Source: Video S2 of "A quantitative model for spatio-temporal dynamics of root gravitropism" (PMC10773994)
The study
The authors film wild-type Arabidopsis thaliana seedling roots on vertical phytagel plates turned by 90° so the roots lie about horizontal, and develop a mathematical "root model" (RM) with sensing at the tip and growth in a zone near the tip.

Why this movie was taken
It sets one filmed root beside a simulation whose parameters were fitted only to that root's tip angle. Four panels, left to right: (1) camera image with the extracted centerline in red (white scale bar 1 mm); (2) root shape in x-y (mm), experiment solid, RM fit dashed, coloured by local curvature (magenta positive, green negative), with a circle (experiment) or triangle (model) marking the growth zone; (3) measured and (4) simulated curvature kymographs, position from the base in growth-zone lengths (horizontal) against growth-normalised time running down, 0 to 5; the dashed line delimits growth and mature zones. The kymographs are complete from the start; a horizontal line marks the current time. Pictures were taken every 10 min; no clock in hours is printed.

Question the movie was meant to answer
How do the root's shape and curvature change after tilting, and how does the simulation compare?

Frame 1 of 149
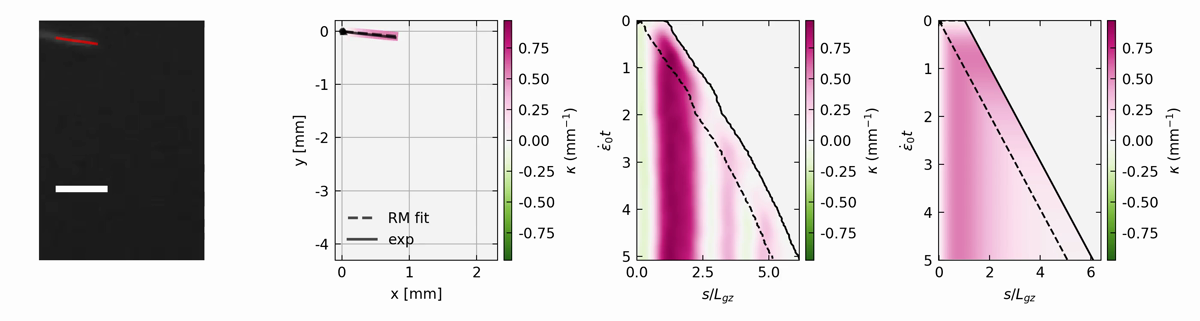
The organ here is the tip of a young Arabidopsis root, whose gravity sensor and bending motor lie in different places. From other work, dense amyloplasts in the columella cells of the cap settle onto the new lower side after a tilt. PIN auxin carriers then send more auxin along the lower flank, where it slows cell elongation. The upper flank outgrows it, so the root curves downward. None of these cells or molecules is resolved here; the movie reports only their mechanical result, the shape of the organ.

Only cells in the growth zone behind the tip can bend the root in this way. As they leave it and stop elongating, whatever curvature they carry should become fixed in mature tissue. The experiment asks whether tip sensing plus growth confined to this zone can reproduce the whole curvature pattern when the model is fitted to tip angle alone.

At the start the root lies close to horizontal, its tip dipping only slightly, and the traced 0.8 mm or so is almost straight. That stretch is about one growth-zone length, so nearly all of it can still elongate. The gravity stimulus is near its maximum, but differential growth has yet to produce appreciable bending, and model and root still overlap.

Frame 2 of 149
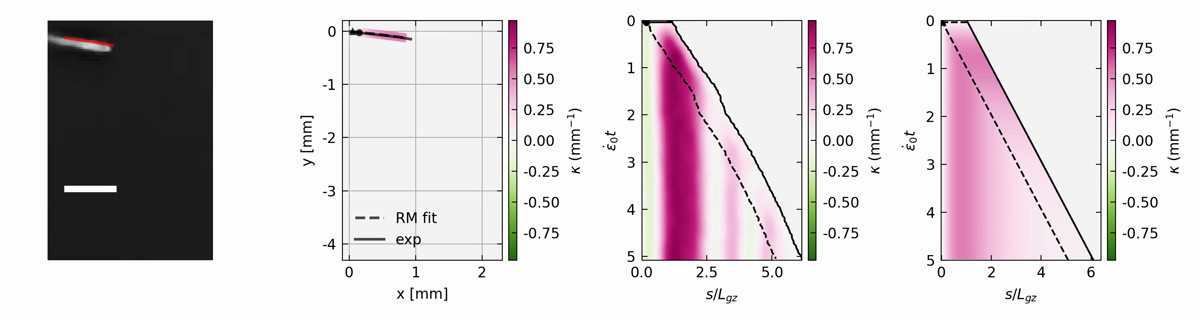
The root has not visibly begun to bend. Its traced stretch still points about as shallowly below horizontal as before and remains nearly straight, overlapping the model. This fits the early lag of the response: in other work, amyloplasts settle within minutes, but auxin redistribution and unequal elongation take longer to turn the organ. Those steps are probably under way here, though none is resolved.

The traced length rises from roughly 0.8 to 0.9 mm, and the growth-zone marker has moved slightly off the base, as expected if the zone travels with the advancing tip and leaves maturing cells behind. Some of this should be real elongation, but more than 0.1 mm in a single 10 min interval would be unusually fast for Arabidopsis. The root is also much brighter in this picture, so part of the gain is probably better detection of the tip.

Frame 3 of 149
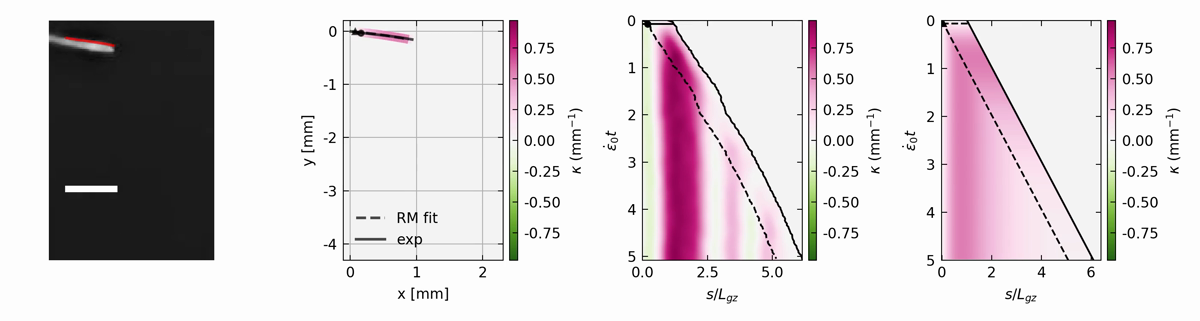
The root is still elongating almost straight ahead, with at most the first hint of a downward turn. Its tip gains only about 0.02 to 0.04 mm. If frames are 10 min apart, that is an ordinary Arabidopsis growth rate, which supports the earlier suspicion that much of the previous jump came from better tip detection. The growth-zone marker stays just ahead of the base, so nearly all the traced tissue can still elongate.

The distal part of the centerline dips perhaps slightly more steeply than before, but the difference is close to tracing error, and root and model still overlap. A faint dip is what slightly faster elongation of the upper flank would produce: a small difference in growth rate between flanks needs time to accumulate into visible curvature. Auxin asymmetry is probably building by now, although this movie cannot show it. The tip remains far from vertical, so the gravity stimulus should still be strong.

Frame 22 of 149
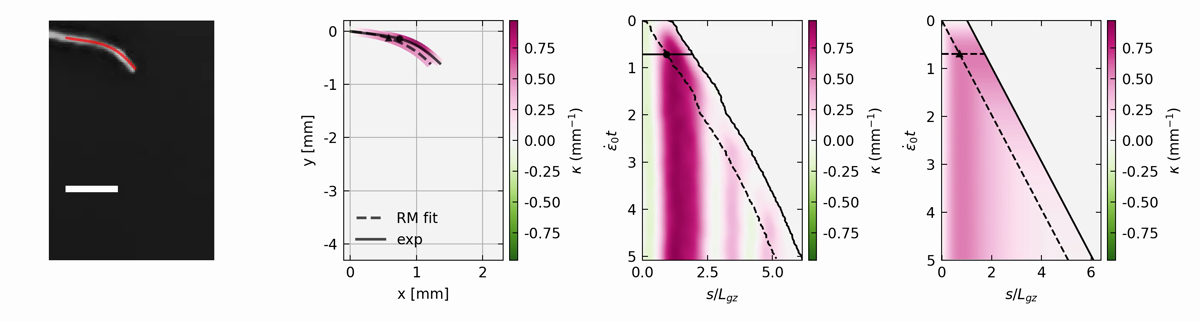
The root is now bending strongly: its upper flank is outgrowing its lower flank in the growth zone. Over roughly 3 h (at 10 min per picture) the tip steepens from about 10–15° to nearly 50° below horizontal, so the faint dip suspected earlier was probably the onset. The turn is progressive, perhaps fastest early on, while the traced root lengthens by about 0.6 mm. Bending therefore accompanies sustained elongation, consistent with an auxin-dependent growth difference rather than a general arrest.

The basal half-millimetre stays almost straight, as its cells were leaving the growth zone before much bending built up. The growth-zone boundary is just reaching the basal edge of the bend, which still lies mostly in tissue able to grow.

The model reaches a similar tip angle, but its curvature is weaker, broader and begins closer to the base, so its shape falls below the real root. Differential growth in this root is probably more concentrated along the zone than the model assumes.

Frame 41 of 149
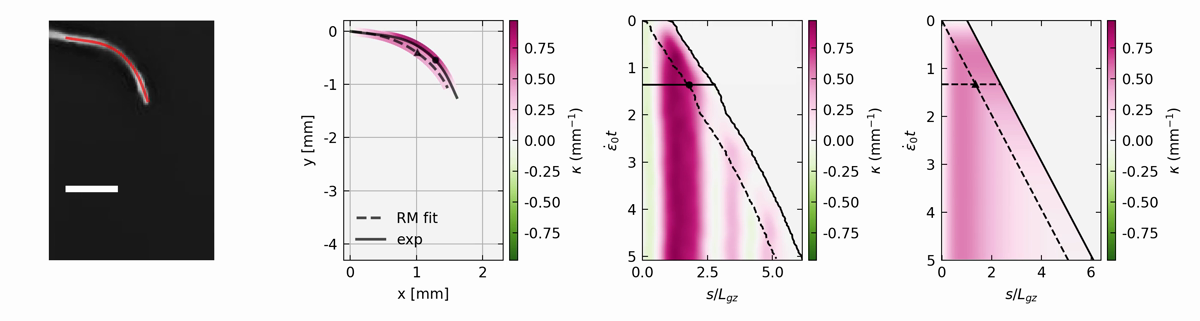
The root keeps turning down, but the turn is fading while growth continues. Over about 3 h (at 10 min per picture) the tip steepens from nearly 50° to about 70° below horizontal, mostly in the first half, yet the root adds roughly 0.7 mm. Elongation on the two flanks is therefore becoming more equal. This fits a stimulus that weakens as the tip nears vertical. In other work, auxin asymmetry in Arabidopsis is largely lost at about 40°, so the later turning may be residual differential growth.

The growth zone has advanced with the tip, and its boundary now lies well inside the bend. Most of the strong curvature thus sits in mature tissue and has stayed in place, as expected once cells stop elongating. Newer tissue behind the tip is straighter.

The real root has outgrown the simulation and carries a tighter bend farther from the base. A constant model growth rate probably explains part of this offset.

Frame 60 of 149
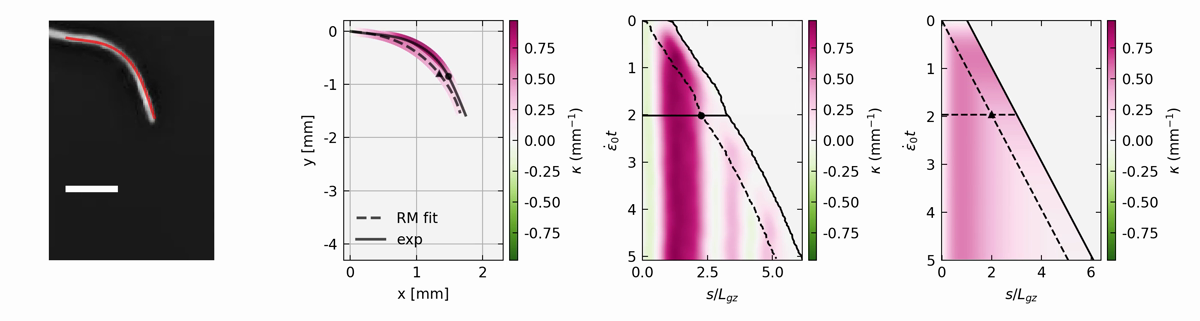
The root has nearly stopped turning and is extending almost straight, at about 70° below horizontal. Its flanks must therefore be elongating almost equally, although the tip is still some 20° short of vertical. The remaining stimulus is probably too weak to sustain much auxin asymmetry, or any residual bending is offset by a straightening tendency; shape alone cannot separate these.

Growth has also slowed: the tip gains roughly 0.35 to 0.4 mm in about 3 h (at 10 min per picture), around half the previous rate. Turning was already fading before this, so slower elongation may contribute to the plateau without fully explaining it. The cause of the slowdown is not visible.

The growth-zone boundary has reached the distal edge of the strong bend. Nearly the whole bend now lies in mature tissue and persists unchanged, while nearly straight tissue is added beyond it.

The steadily growing simulation has almost caught up in depth, supporting the growth-rate explanation for the earlier offset. Its broader, weaker bend remains, so matching tip angle does not guarantee matching shape.

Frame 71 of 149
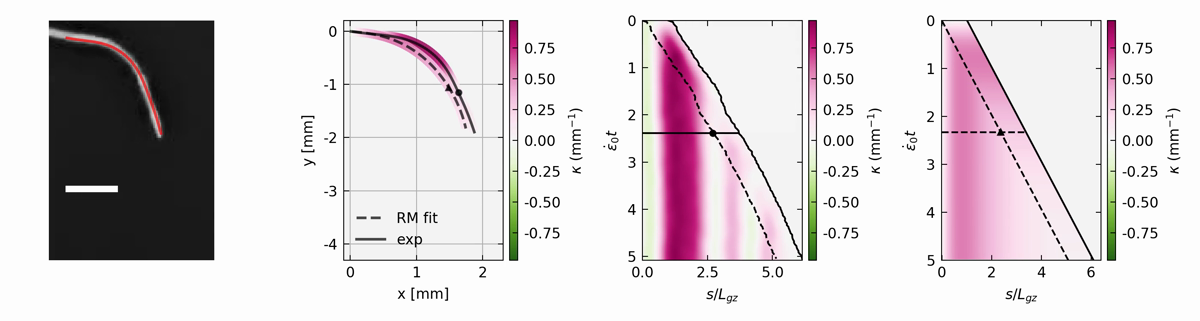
The root has resumed faster growth and is only just beginning to turn again. The tip gains about 0.35 mm in under 2 h (at 10 min per picture), roughly 0.19 mm/h against about 0.12 mm/h before, close to the rate during the bend. For most of this interval its angle nevertheless stays near 72° below horizontal, so growth recovered before turning did. This weakens slow elongation as the sole explanation for the plateau and favours a growth asymmetry that had become too small, or was being offset by a straightening tendency. What lifted the slowdown is not visible.

In the last few pictures the tip steepens by about 2°, to nearly 74°, and the middle of the growth zone now carries weak downward curvature, about 0.2 per mm where the tissue was almost straight before. The upper flank has therefore probably begun to outgrow the lower one again. The growth zone has left the strong bend completely behind. That bend persists unchanged in mature tissue, and the newest mature cells beyond it are almost straight.

The simulation stays slightly shorter and keeps its broader bend. The root is now growing at about the model's constant pace, so the gap between the tips hardly changes.

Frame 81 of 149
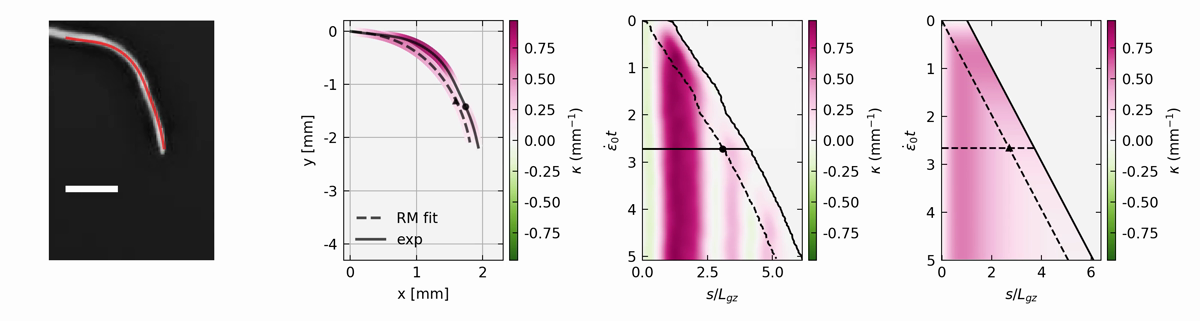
The root is turning again: its upper flank is once more outgrowing the lower one, though far more weakly than in the first bend. Over about 100 min (at 10 min per picture) the tip steepens from about 74° to nearly 79° below horizontal, a rate near 3° per hour against 9–12° per hour in the first turn. The weak curvature that had just appeared was therefore the start of a real correction.

Downward curvature of up to about 0.3 per mm now occupies the growth zone, mostly its basal half, and a nearly straight mature stretch separates it from the old bend. The tip advances about 0.3 mm at an almost unchanged rate, so the renewed turn does not come from a burst of growth. Nor had the tilt increased during the plateau, so a stimulus that was simply too weak does not explain why turning restarted. The columella probably still senses the remaining tilt and drives a small auxin asymmetry, perhaps with changed sensitivity or less opposition from straightening, but spontaneous nutation or contact with the gel could also contribute.

The simulation has steepened to a similar angle, but its curvature fades smoothly along the root, without this separate second bend.

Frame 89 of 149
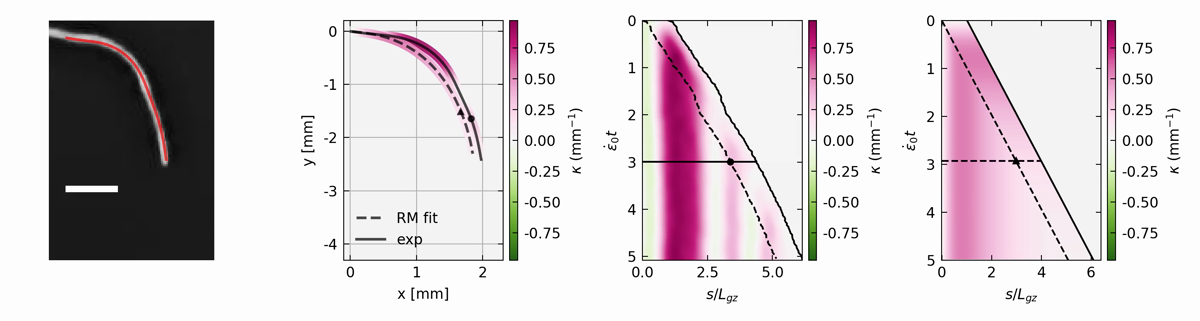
The root is completing its second, weaker correction, and the tissue that made it is starting to mature. The tip stays at roughly 80° below horizontal, with only about 2° of further steepening, while it advances about 0.22 mm in 80 min (at 10 min per picture). At about 0.16 mm/h, this is at most slightly slower than before. The flanks are therefore again elongating almost equally, and the turn is fading without any marked loss of overall growth, as expected if the remaining tilt now drives very little auxin asymmetry.

The growth-zone boundary has moved into the second bend, so its basal part now belongs to mature tissue, while the distal growth zone is nearly straight. Cells that bent while elongating are apparently carrying that curvature out of the zone, as in the first bend, which remains unchanged.

The simulation, also close to vertical, still trails slightly and has no separate second bend. The root's correction came in pulses that a smooth approach to vertical does not capture; their cause is unresolved.

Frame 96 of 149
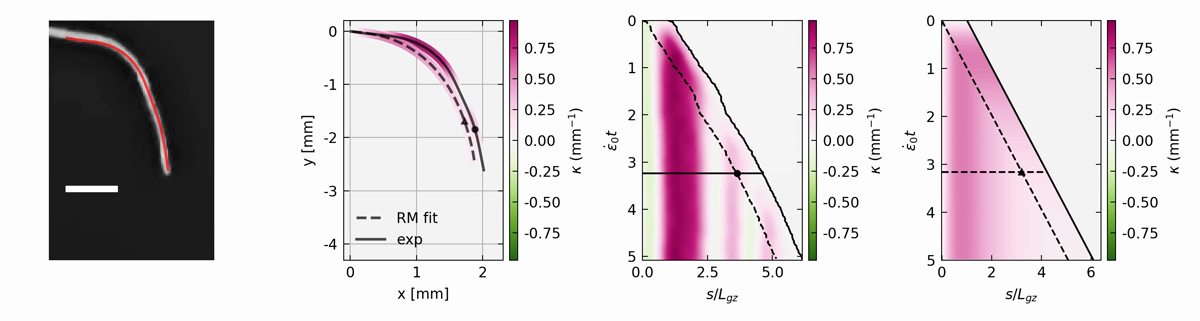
The root is growing almost straight toward vertical, and its second correction is passing out of growing tissue. Over about 70 min (at 10 min per picture) the tip advances roughly 0.2 mm, close to its previous pace, while its direction stays near 80° below horizontal. The flanks are therefore still elongating almost equally.

The growth-zone boundary has crossed most of the second bend and is nearing its distal edge, leaving nearly straight tissue in the zone ahead. That curvature keeps its place along the root as its cells mature, neither deepening nor unbending measurably. This repeats, at lower amplitude, the fixation seen in the first bend.

If the stimulus scales with the sine of the tilt from vertical, as gravitropism models commonly assume, about 10° leaves only a sixth or so of the maximum. The resulting auxin asymmetry is probably too small for visible bending over an hour, though a straightening tendency could also mask it. The simulation keeps pace, still slightly shorter.

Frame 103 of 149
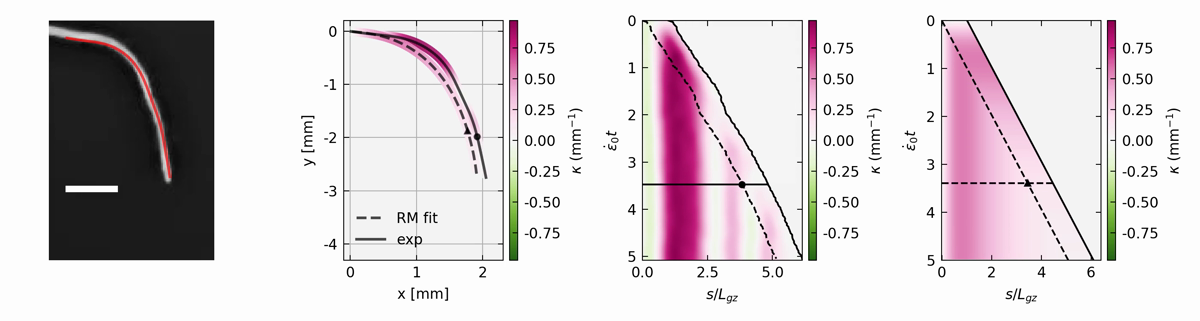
The root is coasting: it keeps elongating with almost equal growth on its two flanks, about 10° short of vertical, and no new downward bend is measurable. The tip direction, if anything, backs off by a degree or so from its steepest value about an hour and a half earlier. This is close to the tracing limit, but it would mean that the lower flank has grown slightly faster for a while. The tip advances roughly 0.15–0.18 mm in 70 min (at 10 min per picture), about 0.13–0.15 mm/h, at most a little slower than before. The constant-rate simulation gains more, about 0.2 mm, so the depth gap shrinks.

The growth-zone boundary now sits at the distal edge of the second bend, so nearly all of that curvature is held in mature tissue, unchanged, and the zone ahead is close to straight. As in the first plateau, turning pauses while some tilt remains. The residual stimulus may be too weak to build a visible auxin-driven difference at this growth rate, or straightening may be cancelling it; a slight back-turn would favour straightening or nutation, but shape alone cannot decide.

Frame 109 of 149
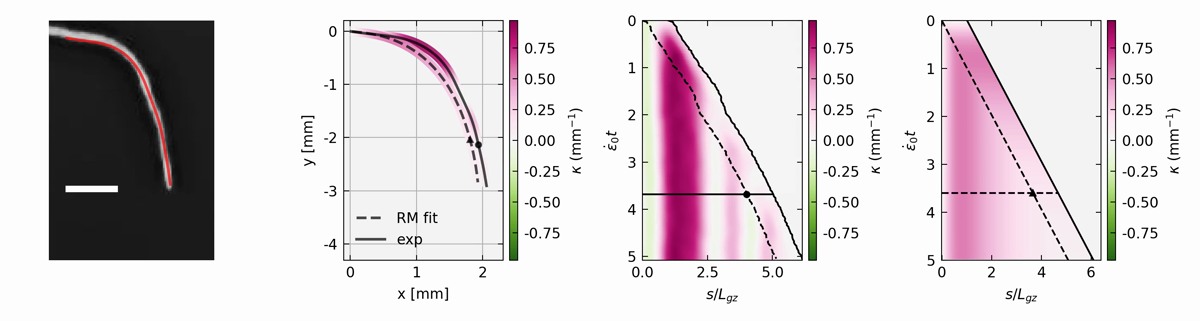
The root continues to elongate and leaves the second bend behind, and it has stopped backing off and may be starting to turn down again. Over about 60 min (at 10 min per picture) the tip advances roughly 0.15 mm while its direction steepens by only about 1–1.5°, to near 81–82° below horizontal. The simulation gains about as much, so the depth gap barely changes and any slowing of growth is mild.

The growth-zone boundary has now passed the distal edge of the second bend. That bend and the first keep their position and strength, as expected of cells that have stopped elongating.

The tissue still able to grow is almost straight. Its basal part is close to zero curvature, which fits the recent pause, when the flanks elongated equally or the lower one briefly led. Its distal half shows very faint downward curvature, about 0.1 per mm. If that persists as the tissue advances, the upper flank has begun to outgrow the lower one again; for now it is close to the tracing limit.

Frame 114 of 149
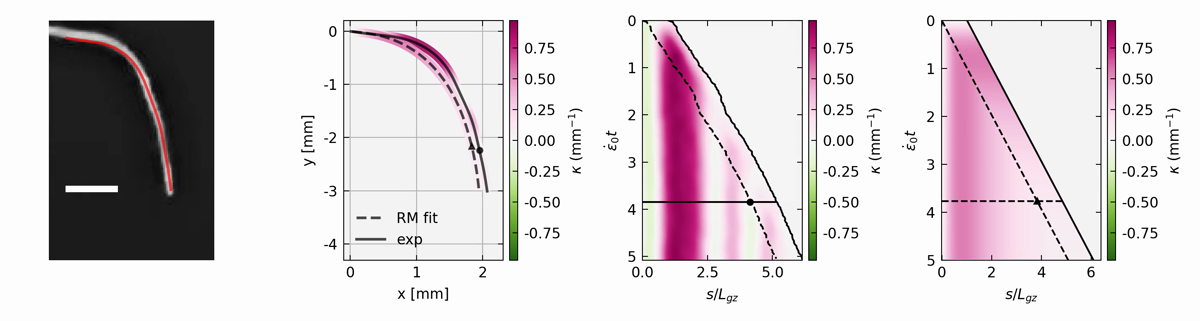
The root is still growing steadily, and a third downward correction is starting in its growth zone. Over about 50 min (at 10 min per picture) the tip advances roughly 0.1 mm, close to its recent pace, and steepens by about a degree, to some 8° from vertical. That adds to the degree or so gained just before, so the tip has been turning down steadily since the pause. The measured curvature is faintly positive, about 0.1 per mm, in the distal half of the zone, ahead of tissue that is flat or slightly reversed. In the outline alone this is barely detectable.

The upper flank is probably outgrowing the lower one slightly again. The remaining tilt can then still drive a response, perhaps through a small auxin asymmetry, which counts against a stimulus simply too weak to act. Slow nutation could give the same alternation of bent and straight tissue.

The two older bends stay fixed in mature cells. The simulation gains slightly more and has nearly matched the root's depth, still without separate pulses of curvature.

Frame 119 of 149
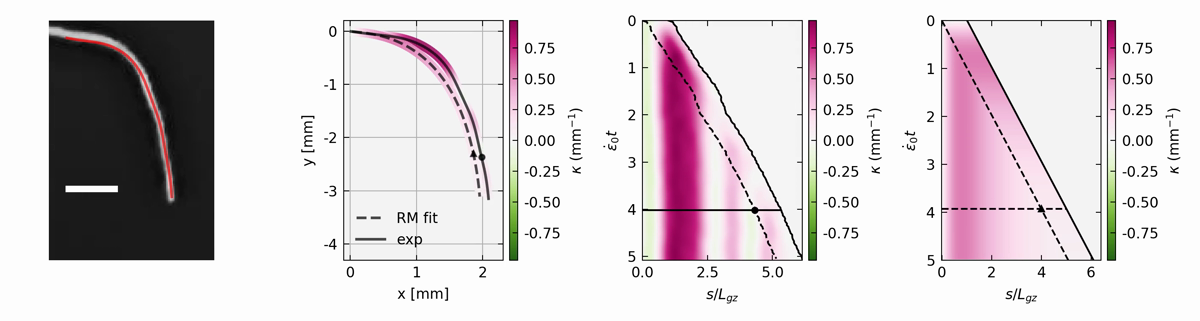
The root keeps elongating toward vertical, and its third correction is now clearly measurable. Downward curvature persists in the middle of the growth zone as the tissue advances and has strengthened to about 0.2–0.25 per mm, so tracing noise no longer explains it. The tip steepens by another 1.5° or so, to about 84° below horizontal, roughly 4° more than at the pause. The upper flank is therefore outgrowing the lower one.

The tip advances roughly 0.1 mm in 50 min (at 10 min per picture), its recent pace, so a change in overall growth rate is not needed to explain the curvature. The growth-zone boundary has meanwhile passed through most of the flat or slightly reversed tissue, whose cells now join the mature zone without measurable unbending.

The root turns faster now, 6–8° from vertical, than it did on its first plateau at almost 20°. Residual tilt alone therefore does not set the turning rate. Residual gravity sensing with delayed feedback, or slow nutation, could each produce this alternation. The simulation keeps pace, with only smooth, fading curvature.

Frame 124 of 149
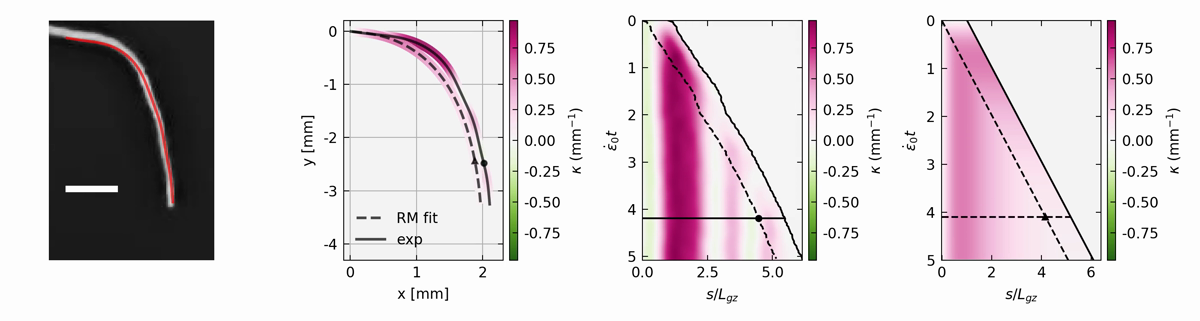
The root is carrying its third correction further: the upper flank is still outgrowing the lower one in the basal and middle parts of the growth zone. The downward curvature there now stands out from the flat tissue behind it, and the tip has steepened by about 2° to roughly 86° below horizontal. The tip gains about 0.1 mm in 50 min (at 10 min per picture), so overall growth is steady.

The growth-zone boundary has crossed the flat or faintly reversed tissue and is reaching the basal edge of the new bend, while both older bends stay fixed. Since the last pause the tip has turned about 6°, more slowly than in the second correction but already over half as far. The downward bends far outweigh the reversals. That bias fits a gravity-driven auxin difference better than symmetric nutation alone, although nutation added to a gravity response could look similar.

The simulation gains slightly more and now about matches the root's depth, still without pulses.

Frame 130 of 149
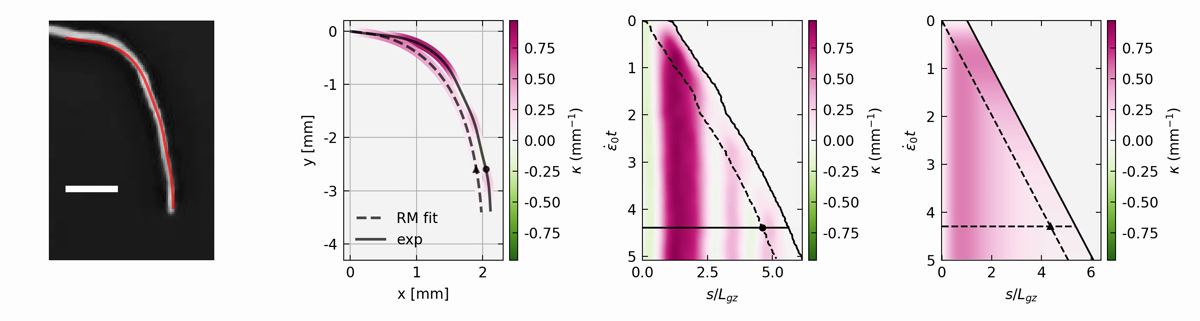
The root is now nearing the end of its third correction: the upper flank has outgrown the lower one in the basal half of the growth zone, while the tissue nearer the tip is almost straight. The bend is clear against the flat stretch behind it, with a peak curvature of about 0.3 per mm, almost that of the second bend. The tip has turned by 6–7° since the pause and now lies 3–4° from vertical; the growing part as a whole averages about 5°.

The tip advances about 0.12 mm in 60 min (at 10 min per picture), its recent pace, so the turn still needs no change in overall growth. The growth-zone boundary has reached the basal edge of this bend, whose first cells are starting to mature; both older bends stay fixed.

So small a tilt leaves under a tenth of the maximal stimulus if sensing follows its sine, so any auxin asymmetry is probably slight, and nutation could contribute. The simulation matches the root's depth, but without this pulse.

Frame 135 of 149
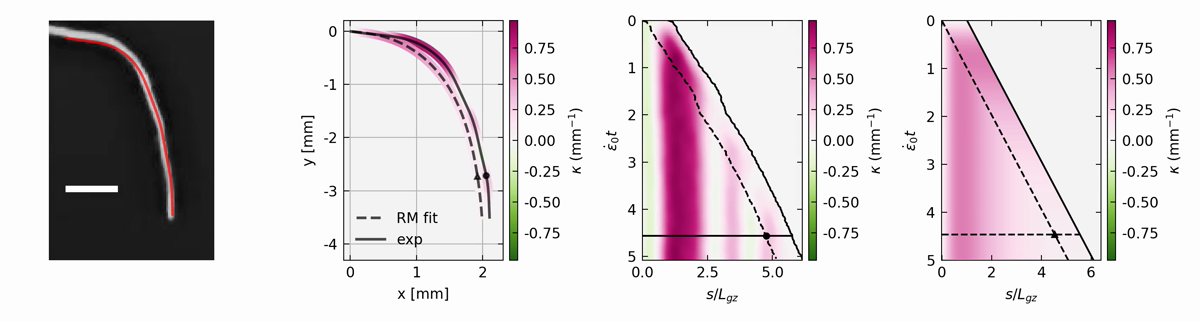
The root is now maturing its third bend while the growing tissue ahead stays nearly straight, so the upper flank's slight growth advantage has mostly faded. The growth-zone boundary has moved from the basal edge into this bend, toward its middle. The cells it has passed keep their curvature, the third time this root has fixed a bend by carrying it out of the growth zone.

The tip advances about 0.1 mm in 50 min (at 10 min per picture), its recent pace, and steepens by about another degree to some 2° from vertical; the growing part averages 3–4°. Little gravity stimulus remains, and any auxin asymmetry is probably too small to bend the organ visibly.

The third bend is about as long as the second and nearly as strongly curved, and the tip has turned about 8° through it, close to the 9° or so of the second. The root made this correction from half the starting tilt, which does not fit a response simply proportional to tilt and leaves room for nutation alongside residual gravity sensing. The simulation matches the root's depth but still lacks these pulses.

